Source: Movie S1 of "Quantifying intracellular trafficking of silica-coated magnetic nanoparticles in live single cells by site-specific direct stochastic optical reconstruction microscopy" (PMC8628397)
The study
The authors use dSTORM, a super-resolution method that localises fluorescent emitters over many camera frames, to count and locate 50 nm silica-coated cobalt ferrite nanoparticles in live HEK293, NIH3T3 and RAW 264.7 cells.

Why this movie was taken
It shows raw fluorescence of the kind used for dSTORM reconstruction. A HEK293 cell was incubated with nanoparticles (0.01 µg/mL; 5 h according to the caption) and imaged in an oxygen-scavenging, thiol-containing buffer under simultaneous 532 nm (excitation) and 405 nm (activation) lasers on a prism-type TIRF microscope with a 100x objective. White signal on black is the rhodamine dye (RITC) in the nanoparticle shell. There is one panel; no cell or nuclear marker is described for it. The full acquisition was about 10,000 frames; this file has 117, and how they were selected is not stated. No clock, frame interval or scale bar is given.

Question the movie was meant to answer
How does the fluorescence of the dye-labelled nanoparticles in the cell behave from frame to frame under these imaging conditions?

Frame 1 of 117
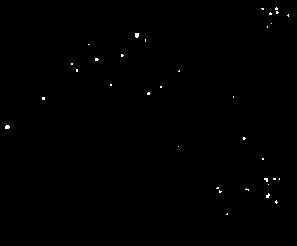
The HEK293 cell has been exposed for about five hours to 50 nm particles, each a cobalt ferrite core in a silica shell carrying many RITC molecules. Work with the same kind of particle in other cultures suggests that it gathers and settles on the cell surface and then enters by endocytosis (PMC4932509); engulfed particles usually move on toward lysosomes, often several to a vesicle. Here only the dye reports on them: with no membrane or organelle marker, a spot could be a particle on the cell surface, one stuck to the glass, or one or more inside a vesicle. Prism-type TIRF also favours particles near the illuminated interface.

The movie probes the dye's switching. Strong excitation with thiol drives rhodamines into a stable dark state, a radical ion, and unlike carbocyanines they can switch even with oxygen present (PMC6260607); 405 nm light is meant to help return them to the emitting state. If few dyes emit at once, each can be localised separately.

In this frame roughly thirty separate sites emit on an otherwise dark field, so the emitters look sparse. Nearly every point is shown either fully lit or dark, however, so weakly emitting particles may be hidden and only the extent of a spot, not its brightness, can be compared. Most sites are isolated, but two groups lie close together, perhaps where particles have gathered in neighbouring vesicles. The larger sites probably hold more emitting dyes or particles. One frame cannot count particles, because those with all their dyes dark are invisible, nor can it show blinking or transport.

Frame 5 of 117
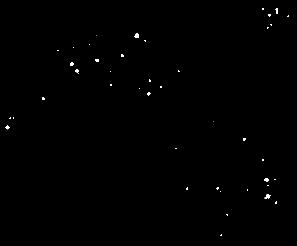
The RITC in the particle shells is switching while the particles hardly move. Strong sites, such as the bright one at the far left and the two largest in the lower-right group, emit throughout and only change outline, as expected if many dyes, or several particles in one vesicle, take turns emitting. Weak sites are intermittent: a faint one near the centre is lost once and then returns, while another just above a steady site in the upper group comes on, drops out and comes back. Return at the same place argues against bleaching and fits dyes leaving and re-entering the emitting state. Particles bobbing in the evanescent field could look similar, and the hard contrast may turn modest dimming into apparent darkness.

Several sites absent at the start now emit, so the first frame did undercount them. No site shows directed travel, but the unknown frame interval means slow vesicle transport cannot be excluded.

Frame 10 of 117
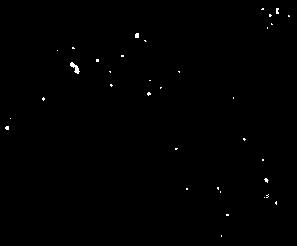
The dyes keep cycling between dark and emitting states at fixed places, and dark periods vary in length. The site just above the steady one in the upper group goes dark for three frames and then returns where it was, whereas the faint site near the centre goes on and off almost every frame. A site right of centre, dark at frame 5, now emits intermittently.

In the upper-left pair, the neighbours appear to join, separate and join again without moving together. Vesicle fusion would not reverse so readily, so fluctuating emission from two closely spaced particles or vesicles, with overlapping blurred images, is the simpler reading.

One of the two largest lower-right sites, strong through frame 8, loses most of its emission at 9 and is a few weak fragments at 10, while its neighbour above stays large. Probably many of its dyes have gone dark together, but bleaching or a vesicle leaving the evanescent field is possible; recovery would argue against bleaching. No site clearly travels.

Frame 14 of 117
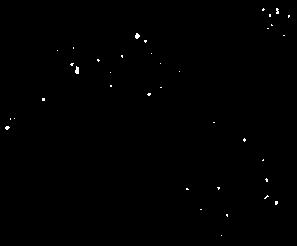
The dyes continue to switch while their particles stay in place, and the lower-right site that had nearly gone dark now helps explain why. It recovers at the same position within a frame, then shrinks again to a short streak. Bleaching is irreversible, so it cannot account for the earlier loss; a changing subset of emitting dyes probably can, although a vesicle shifting in the evanescent field remains possible.

Dark periods also lengthen for two weak emitters: the faint site near the centre and the one above the steady site in the upper group are both dark from frame 11 onward. This may be a long dark state or bleaching. Meanwhile several previously dark places emit, including a second spot beside the faint one at the far left, so the emitting population turns over. The upper-left pair stays separated with neither member moving off, again favouring two neighbours over fusion. A weak spot below the brightest upper site reappears slightly displaced, which could be a second emitter or small motion.

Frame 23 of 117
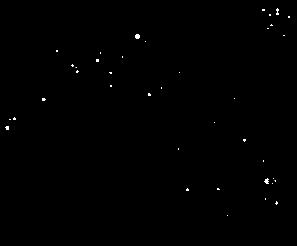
The dyes keep switching at fixed sites, and the pattern now argues that the long dark periods in the last interval were reversible rather than bleaching. A site near the centre, apparently the faint one lost since frame 11, emits again at frames 16 and 17, is dark from 18 to 20, then returns at the same place by 21. Weak emitters also flash beside two steady upper sites, one at frame 19 and one at 23; the first lies where the other lost emitter was.

Brighter sites change more gradually. In the lower-right group, one particle or cluster grows from about frame 19 into a large, ragged spot, while a neighbour dark at frame 14 now emits weakly. The larger member of the upper-left pair instead shrinks sharply after frame 21. Opposite changes at once point to local changes in how many dyes emit, not a change in laser power or focus, though vesicles shifting in depth could contribute. Two weak sites near the lower edge are dark from frame 19; bleaching remains possible there. No site clearly travels.

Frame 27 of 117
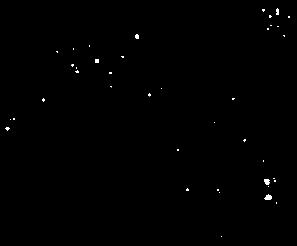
Both large lower-right sites flare together. The one that had dwindled near frame 10 stays a weak speck until 25, lights as scattered fragments at 26 and becomes one of the largest spots at 27; the site above it roughly doubles in extent over the same frames. Many RITC dyes on these particles or vesicle clusters have probably returned to the emitting state almost together. The flare again argues that the earlier dimming was not bleaching, although this patch moving deeper into the evanescent field could also brighten two neighbours at once. The small outer neighbour dims as they grow, so the illumination did not simply rise.

Elsewhere, switching is fast and local. A site near the centre brightens for two frames, is dark at 26 and returns in place. Two weak emitters appear in the upper group at 25, while the one beside the steady site goes dark. The upper-left pair bridges at 26, then separates, again favouring overlapping neighbours over fusion. A faint lower-edge emitter at 27 may be one of the two thought lost. No site clearly travels.

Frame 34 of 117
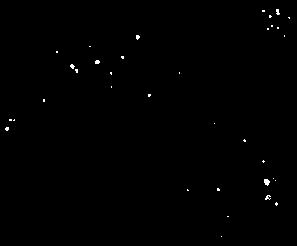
The large lower-right site that flared at frame 27 now loses emission in stages rather than all at once. It is notched at 28, partly refills at 29, then grows ragged and is only a broken outline by 34. Probably its RITC dyes are leaving the emitting state a few at a time, though some bleaching or movement in the evanescent field could contribute. With contrast this hard, the hollow centre cannot be read as a vesicle wall. Meanwhile its small outer neighbour brightens and the large site above stays strong, so the decline is local.

A site in the middle of the lower half of the field emits at 27, slightly to one side at 28, is dark at 29, and later emits from both positions again. Two neighbouring emitters taking turns would explain this, but so would vesicle jitter. The lower-edge emitter that reappeared at 27 persists through several frames, drops out at 32 and returns, supporting recovery over bleaching. No site travels clearly.

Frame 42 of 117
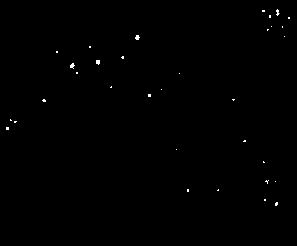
The two large lower-right sites now lose most of their emission, in different ways. The lower one drops abruptly, from a sizeable ragged spot at frame 36 to dark at 37, then shows only as a small intermittent spot to one side of its former centre, on at 38, dark again at 40 and on at 41. The upper one declines in steps: large through 36, smaller at 37, more compact but still shrinking to 41, and a few fragments at 42. Their RITC dyes probably leave the emitting state in uneven groups, though bleaching or a vesicle shifting in depth would look similar until they recover. What remains of the lower site may be a subset of dyes or one particle within a cluster, or the vesicle may have moved slightly. Their outer neighbour stays bright, so the illumination has not failed.

Near mid-field, an emitter dark at 35 is bright from 36 to 38, dark to 41, then weak at nearly the same place at 42. That abrupt burst fits switching, though a particle briefly approaching the interface is possible. One lower-edge emitter flashes back at 39. No site clearly travels.

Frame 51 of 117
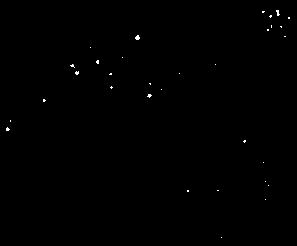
The lower-right particles now lose emission as a group. The largest site partly refills at frame 47 but is down to two specks by 51, the lower site is dark at 43, returns, then is weak again, and their outer neighbour shrinks from 43 and is dark at 51. That neighbour can no longer serve as a steady local reference, but the brightest upper site and the upper-right group still emit strongly, so the lasers have not failed overall. Independent dye switching could coincide this way; shared bleaching, or this part of the cell shifting within the evanescent field, is also possible.

In the upper-left pair, the lower member is lost at 45, returns at 47 and by 51 is again larger than its neighbour. Neither approaches the other, so dyes switching on two separate particles or vesicles still fits best. An upper-group emitter, dark for one frame at 42, returns at 43 and slowly regains strength. The mid-field emitter comes back at 46, bursts at 49 and is dark at 51, showing that its dark periods are reversible. No site clearly travels.

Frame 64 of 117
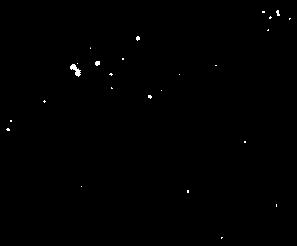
Dye emission becomes concentrated on fewer particles. The lower-right group fails in turn, the largest site fading after 53 and the lower one after 55, and the whole group is dark from 58 to 60. Weak sites elsewhere also drop out, so about 25 sites emit by 64 against some 32 at 51. The outer neighbour, last seen faintly at 57, returns at 62 and the lower site flickers on from 61 to 63, which argues against complete bleaching there; for the largest site, not seen again, bleaching is more plausible.

The upper-left pair gains meanwhile: the upper member strengthens at 55 and the lower at 56, and at 63 and 64 both are large and touch without having converged. More RITC dyes are probably emitting on two close neighbours, although fusion cannot be ruled out. The site beside them also grows, so a regional change in depth within the evanescent field could contribute. A general loss of laser power would not produce gain here and loss there.

Two mid-field emitters burst: one at 53 and again at 61 and 62 in the same place, the other from 54 to 57. The sites keep their arrangement while shifting slightly together, which suggests drift rather than vesicle transport.

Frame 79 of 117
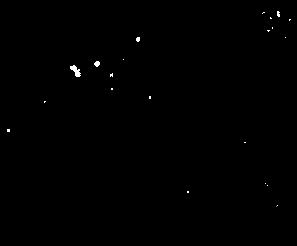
The RITC dyes keep cycling at fixed particles, but emission is now concentrated on few of them: only about 20 sites are lit from frame 71 on, the fewest so far, while the upper-left pair is at its largest. Many weak particles probably sit in dark states at once; bleaching of some is possible.

The pair also gives better evidence against fusion. Its members are distinct at frame 67, joined at 69 and 71, separate from 72 to 74 and joined again from 75. A merged vesicle would not come apart so readily, so close neighbours with fluctuating, overlapping emission remain the better reading.

The mid-field emitter in the lower half emits from 67 to 70, is dark from 71 to 75, and is bright again in place at 76 and 77. The steady site near the centre instead shrinks to about half by 79, probably as dyes enter dark states or bleach. Beside it, a spot flashes at a different position at 70 and 71, then the original neighbour returns at 77, suggesting two emitters.

Two weak specks appear in the lower-right group at 79, at the place of the former largest site, which was therefore probably not fully bleached. Widely separated sites share a small displacement, again favouring drift over vesicle transport.

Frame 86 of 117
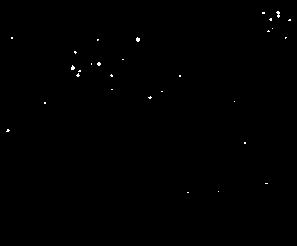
The dyes' emission swings down and then returns across the field, while the particles stay at fixed sites. The upper-left pair thins from frame 81 to a broken outline at 83; its upper member strengthens at 84, the lower at 85, and they are separate at 86. Such alternation fits independent switching on neighbours, again weighing against fusion. The site beside them shrinks to a speck at 84 and recovers by 85, with a second small emitter alongside at 86. The brightest upper site stays put and strong, so this dip is local: probably a different subset of dyes or particles in a cluster, though vesicle jitter is possible.

At 86 many particles come back together: about 28 sites are lit, against 20 at 84, and parts of the upper-right group strengthen. Several lie where emission had been absent for a long time, one in the upper group since 28 and one in the lower half since 54, so even dark spells of 30 to 57 frames were reversible. More dyes are emitting, perhaps by chance, through altered activation or a small change in focus, or across an unrecorded gap; the pair, which does not gain, argues against a uniform brightening. In the lower-right group, emission returns where the two specks lay at 79, further weakening complete bleaching of the former largest site. No site clearly travels.

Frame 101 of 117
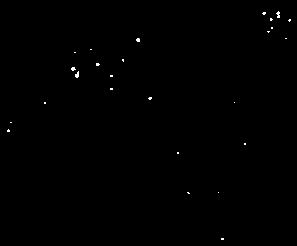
The RITC dyes keep turning over at fixed particles. The widespread return seen at 86 lasts until about 94, with around 30 sites lit, and then eases to about 26. The upper-left "pair" now looks like at least three emitting positions. A small emitter seen between the two members from 86 to 90 is dark at 91. Emission from that gap then extends the upper member at 93 and again from 96 to 99, and the lower one by 101. An intermediate particle or vesicle would explain the repeated bridging without fusion, so my two-neighbour reading was probably too simple.

The mid-field emitter in the lower half, earlier seen in bursts, is now lit in most frames from 89, strongest near 96, but still drops out at 90 and 95, so it is switching more often rather than steadily on. Near the centre, a spot beside the steady site flashes strongly at 89 and faintly at 92 and 97.

The main far-left site fades, is dark from 96 to 98 and returns at 99, so its loss was reversible. A weak upper emitter seen at 89 flickers back at 92 and 98, whereas an isolated one toward the upper-left edge, lit from 84 to 93, stays dark; bleaching is possible there. The upper-right group strengthens, and no site clearly travels.

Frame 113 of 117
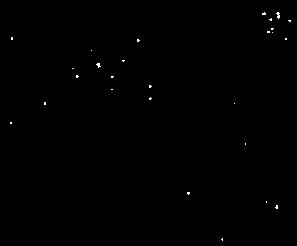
The RITC dyes recover on some particles as they fall silent on others, so switching continues late in the movie. In the lower-right group, dark at 101 and 102, the outer site emits in every frame from 103, and the lower site, dark since 63, returns weakly at 110 and again at 112 and 113. That weakens group-wide bleaching, though a vesicle re-entering the evanescent field could look the same. Just beyond the steady site near the centre, a second emitter comes and goes in the same place, lit at 103, 105, 107 to 109, 111 and 113 but dark between, while its neighbour stays on; that supports two separate, independently switching emitters.

In the upper-left cluster, the intermediate emitter stands apart at 107 and 109, strengthening the three-position reading. By 113 it is dark and the upper member is a speck, while the nearby site stays strong, so this loss is local.

The main far-left site weakens, blinks off at 106 and is dark from 111; its earlier recovery makes another dark state plausible, but bleaching is possible. The isolated emitter toward the upper-left edge, dark since 94, is back in the same place at 112 and 113, so that long silence was not bleaching. No site clearly travels.

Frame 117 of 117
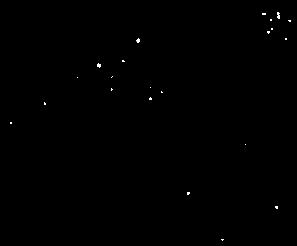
The RITC dyes keep switching to the end of the movie, while the strongest particles stay lit and keep their arrangement. Near the centre, one of the two close emitters goes dark from frame 114 to 116 and returns as a speck at the same position at 117, while its neighbour emits throughout and a third spot appears beside them. Independent switching on separate particles explains this better than movement. In the upper-left cluster, the upper member recovers from 114 but is dark at 117, when the lower is only a speck; the nearby site stays strong, so the change is again local.

Several emitters appear only at 116, as brief, sparse dye bursts would; one lies where a site near the lower edge was last lit at 45, a dark spell of 70 frames. A particle nearing the interface could look similar. About 22 sites emit now against roughly 35 through the first 48 frames, but the number had already fallen to about 20 by 71 to 85 and rebounded to about 30 at 86 to 94. Some bleaching is possible, yet much of the decline was reversible. Across the movie, reversible emission from sites in a fixed arrangement fits dSTORM switching; particle number and intracellular location remain unresolved, and no site clearly travels relative to the others.

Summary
A HEK293 cell was exposed to 50 nm silica-coated particles, each carrying many RITC dyes. Strong excitation with thiol drives rhodamines into a stable dark state (PMC6260607), and 405 nm light is meant to help return them, so each particle emits according to how many of its dyes are on. Sparse sites emitted on a dark field, about 35 at a time through frame 48. The lower-right group flared at 26–36, failed over 37–57 and was dark at 58–60; it returned only weakly and partly afterwards, with one site steady from 103. About 20 sites were lit at 71–85, while the upper-left cluster was at its largest to about 80. At 86 many sites came back together, about 30 until 94, then about 25, with 22 at 117. The brightest upper site persisted but shrank to roughly half, and the upper-right group grew after 86. The upper-left "pair" repeatedly bridged and separated; frames 86–109 suggest three emitting positions rather than fusion. All sites shifted together, slowly and steadily in one direction, by about the width of a large spot over the movie, as stage or whole-cell drift would produce. Once that is allowed for, no site clearly travelled.

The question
Partly answered. The particles' fluorescence is sparse and intermittent: weak sites disappear and return at the same relative position (frames 5, 10, 16–21, 77), while strong sites stay on but change in size. Recovery after darkness (99, 103, 112), including dark spells of 57 and 70 frames (ending at 86 and 116), shows that many losses are not bleaching. Opposite changes in different sites (23, 64, 113) rule out uniform laser fluctuation as the sole cause, although the joint return at 86 could reflect altered activation, focus or an unrecorded gap. This fits RITC switching, but movement in the evanescent field remains possible, and nothing here separates the roles of 405 nm light, 532 nm light and buffer. Points are shown either lit or dark, so dim emission is hidden and apparent darkness need not be complete. Without timing, on and off durations are unknown. Particle number and intracellular location are not shown.

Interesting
First, no site clearly moves relative to the others, even between frames 1 and 117. The particles may be held in stationary vesicles, stuck to membrane or glass, or immobilised because the buffer impairs transport; the recording may also be too brief. The lack of visible travel is fairly certain, the cause is not. Timed imaging with membrane and lysosome markers, in ordinary and switching buffer and on cell-free glass, would test this.

Second, some sites emit almost continuously while others burst. Persistent sites may hold several particles or more dyes; moderately likely, and in the paper's RAW 264.7 movie large clusters likewise stay on while small spots come and go, though depth and local environment also matter. Correlative electron microscopy and single-particle calibration on glass would test it.

Third, the lower-right group loses most of its emission (37–60) while the upper-right group persists and later strengthens. Local membrane lifting, vesicle depth or access to thiol might differ; this is speculative, as chance and bleaching could contribute. A membrane marker with varied TIRF depth, plus trials without 405 nm light, would help separate these.

